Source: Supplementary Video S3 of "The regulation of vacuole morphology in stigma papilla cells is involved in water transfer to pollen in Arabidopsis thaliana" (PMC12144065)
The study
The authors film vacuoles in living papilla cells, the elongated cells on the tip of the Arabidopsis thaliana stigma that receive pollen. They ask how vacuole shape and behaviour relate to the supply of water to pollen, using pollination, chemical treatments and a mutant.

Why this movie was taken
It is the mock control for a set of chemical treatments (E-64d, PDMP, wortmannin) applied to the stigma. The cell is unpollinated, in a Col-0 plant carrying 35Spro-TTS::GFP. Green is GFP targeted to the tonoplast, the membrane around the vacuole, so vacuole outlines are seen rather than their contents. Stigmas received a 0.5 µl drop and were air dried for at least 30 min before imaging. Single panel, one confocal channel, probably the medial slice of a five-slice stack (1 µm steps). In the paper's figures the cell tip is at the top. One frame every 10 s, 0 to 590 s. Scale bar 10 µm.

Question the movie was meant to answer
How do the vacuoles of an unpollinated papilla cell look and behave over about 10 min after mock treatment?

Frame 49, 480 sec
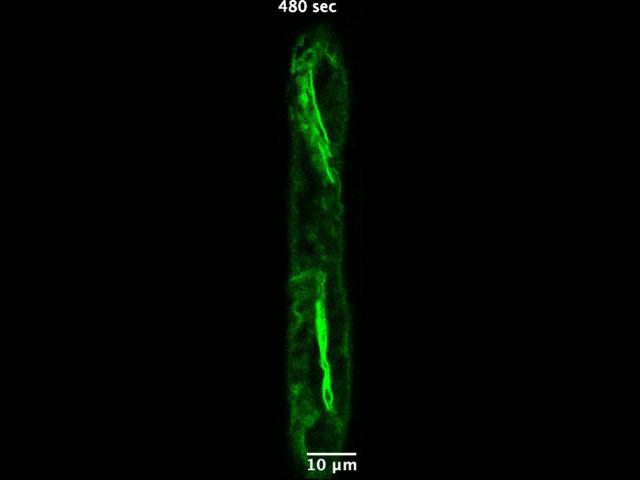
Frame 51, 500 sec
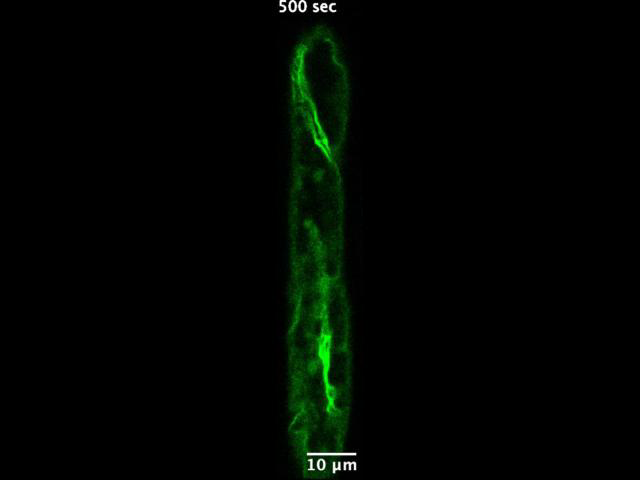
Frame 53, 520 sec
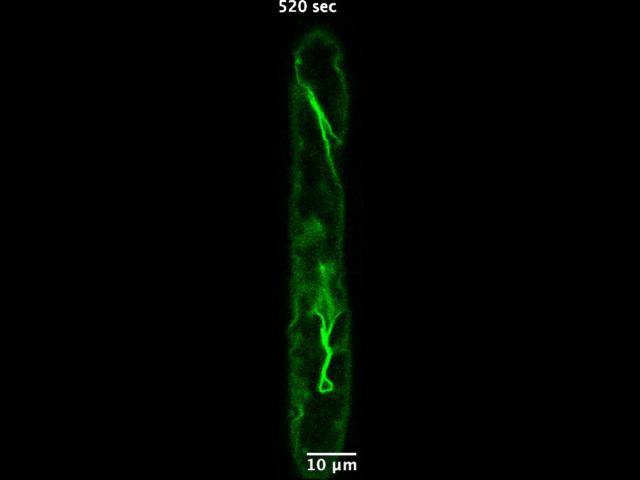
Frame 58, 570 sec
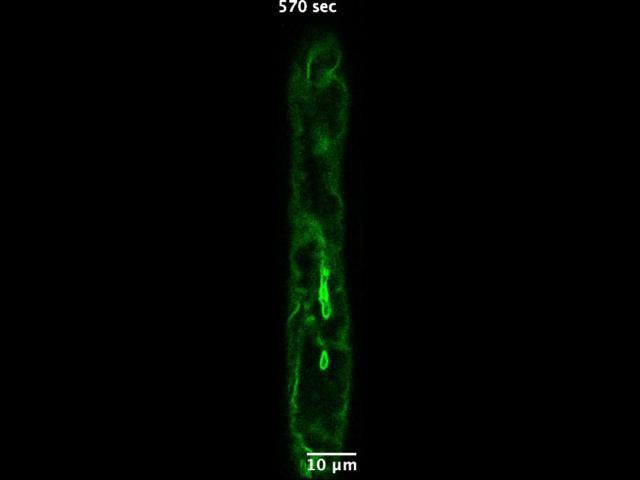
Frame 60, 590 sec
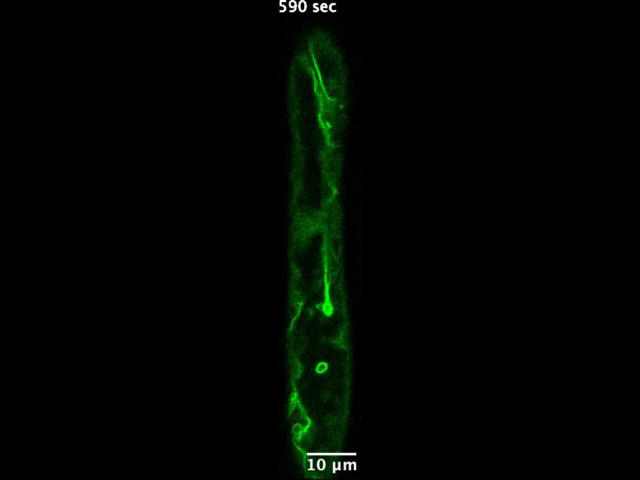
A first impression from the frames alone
A column of folded tonoplast breaks up and leaves a ring that may hold cytoplasm rather than sap. Seen: the continuous basal column at 530 s becomes a hairpin, a small fragment and a looped rod by 550 s. A separate oval is present by 570 s and a ring by 590 s, with dark lumen around it. Established: a strand crossing the vacuole is cytoplasm sheathed by tonoplast. Inference: if such a strand pinches on both sides of a segment, the product is a tonoplast-bounded packet of cytoplasm inside the vacuole, which resembles microautophagy in topology. The notes considered only a bulb, a small vacuole or a hidden neck. If real, ordinary remodelling in an untreated-like cell could deliver cytoplasm to the vacuole. This would matter here because E-64d and wortmannin, the drugs this cell controls for, affect vacuolar degradation and membrane trafficking. The high ring brightness reported in the notes fits a multilayered bulb better than a single-membrane packet, so this stays tentative.

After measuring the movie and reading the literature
A loop of vacuole membrane appears to detach
In one mock-treated stigma cell, once, a membrane fold hanging inside the vacuole breaks up in the imaged slice and leaves a ring about 2.5 µm wide, but the movie cannot show whether the ring is free or whether it holds cytoplasm.

What cannot be tested comes first. This is one event in one cell, and the full sequence was found in none of the 5 other movies opened. The movie is one slice in one membrane channel, so neither attachment outside the slice nor contents can be checked.

Stigma papilla cells before pollination remodel their vacuoles continuously. The paper calls the bright membrane columns of this mock cell constrictions of the central vacuole and arrows the basal one at 8 min. The question is what becomes of that column in the last minute.

The image sequence is real. At 450-460 s the column is joined to basal tonoplast by a Y-junction; by 480-510 s its lower end hangs in dark lumen as a small loop. At 550-560 s a bead lies between loop and upper column, and from 570 s an oval, then a ring about 2.5 µm across, remains. The brightest in-plane path from loop to upper column falls from 145-202 at 520-540 s to 97, 52, 43, 36 and 21. Only the last value is clearly at lumen level; at 570 s the path is still above the lumen's 99th percentile. There is no saturation or frame-repeat problem.

Several measurements do not help the packet reading. Ring size and signal are steady only over the last two frames and higher in the one before, so closure is not shown. Its interior (0.40-0.64 of wall brightness) is close to what simulated empty shells give (up to 0.59). In untreated S1 a strand tip becomes an isolated dot in the next frame. High brightness does not decide for a multilayered bulb either: peak is three to four times the blurred cell edge, but the line-integrated signal is similar to that of the fold's own arms.

I therefore favour a bulb-like end of a retracting fold, quite possibly attached out of plane (0.6), over a closed packet (0.2). Cytoplasm in the column is plausible, not shown: Fig. S1b shows actin between the membranes of such columns in another cell.

In the passages read, the paper reports constriction, fusion and small vacuoles, but not this ring, which falls after its last panel. Bulbs of this size containing cytoplasm are known in Arabidopsis, and release of tonoplast vesicles containing cytoplasm is known in starved roots and BY-2 cells. What is left as new is one such sequence in a papilla cell. The authors' five-slice stack could test attachment; a cytosolic marker would test content.

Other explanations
1. Closed packet of cytoplasm free in the lumen (the reader's idea): about 0.2. For: the neck fades stepwise through a bead stage and ends at lumen level. Against: lumen level in only 1 of 3 late frames; no z data; 20-30 s before the movie ends; volume and signal not conserved from f58 to f59. Contents unreadable: wall-relative interior 0.64, 0.52, 0.40 at f58-60, while simulated empty 0.8 µm shells give 0.19-0.59 depending on optics. The f58 value slightly exceeds that range, but f58 is a narrower oval, so it is not evidence for a filled body.
2. Sap-filled small or tubular vacuole: about 0.1. For: the authors read small rings elsewhere as small vacuoles. Against: it forms from the tip of a fold hanging in lumen.
3. Strand or tube crossing the slice: about 0.1. For: the S1 f22-23 example. Against: a simulated vertical empty tube has an interior of 0-0.05 of the wall, well below that observed; a tilted tube is not excluded.
4. GFP-dimer or multilayered bulb: overlaps with the best explanation. The peak ratio of 3-4 fits the published bright-bulb class; the equal line integral to the parent fold speaks against extra layers relative to that fold. Undecided without a monomeric marker.

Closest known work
Nearest: PMC4411111 (opened): Arabidopsis vacuole bulbs, 1-10 µm, dynamic, associated with tonoplast or strands, containing cytoplasm between folded membranes, possibly enhanced by GFP dimerisation. Same: size, lumenal position, marker type. Differs: seedling tissues; bulbs are described as continuous with the tonoplast.
PMC6901504 (opened): in sugar-starved root and BY-2 cells tonoplast-derived vesicles are released into the lumen, show Brownian motion and contain cytoplasm; interpreted as microautophagy. Differs: starvation and E-64d, contents demonstrated, and released membrane lacked Venus-VAM3, whereas this ring keeps TTS-GFP.
PMC6299085 (not opened, abstract opening only): yeast intralumenal-fragment pathway, an analogy only.
PMC1190192 (not opened, abstract opening only): folded tonoplast in tobacco cells.
Left as new: one time sequence in a papilla cell in which a constriction column ends as an in-plane isolated ring.

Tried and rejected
Interior brightness as a test of cytosol versus sap: rejected, wall blur fills so small a body. Wall brightness as a test of multilayering: rejected, the cell edge is blurred and the parent fold gives similar integrals. Conservation of size as a test of closure: not passed across f58-59, passed only for f59-60. Automatic ring counts as a rate across treatments: rejected as unvalidated and contrast-dependent; a first run returned no output. The S11 (rop2-1) blob at f10-22 sits against the side wall, so it is not a repeat.

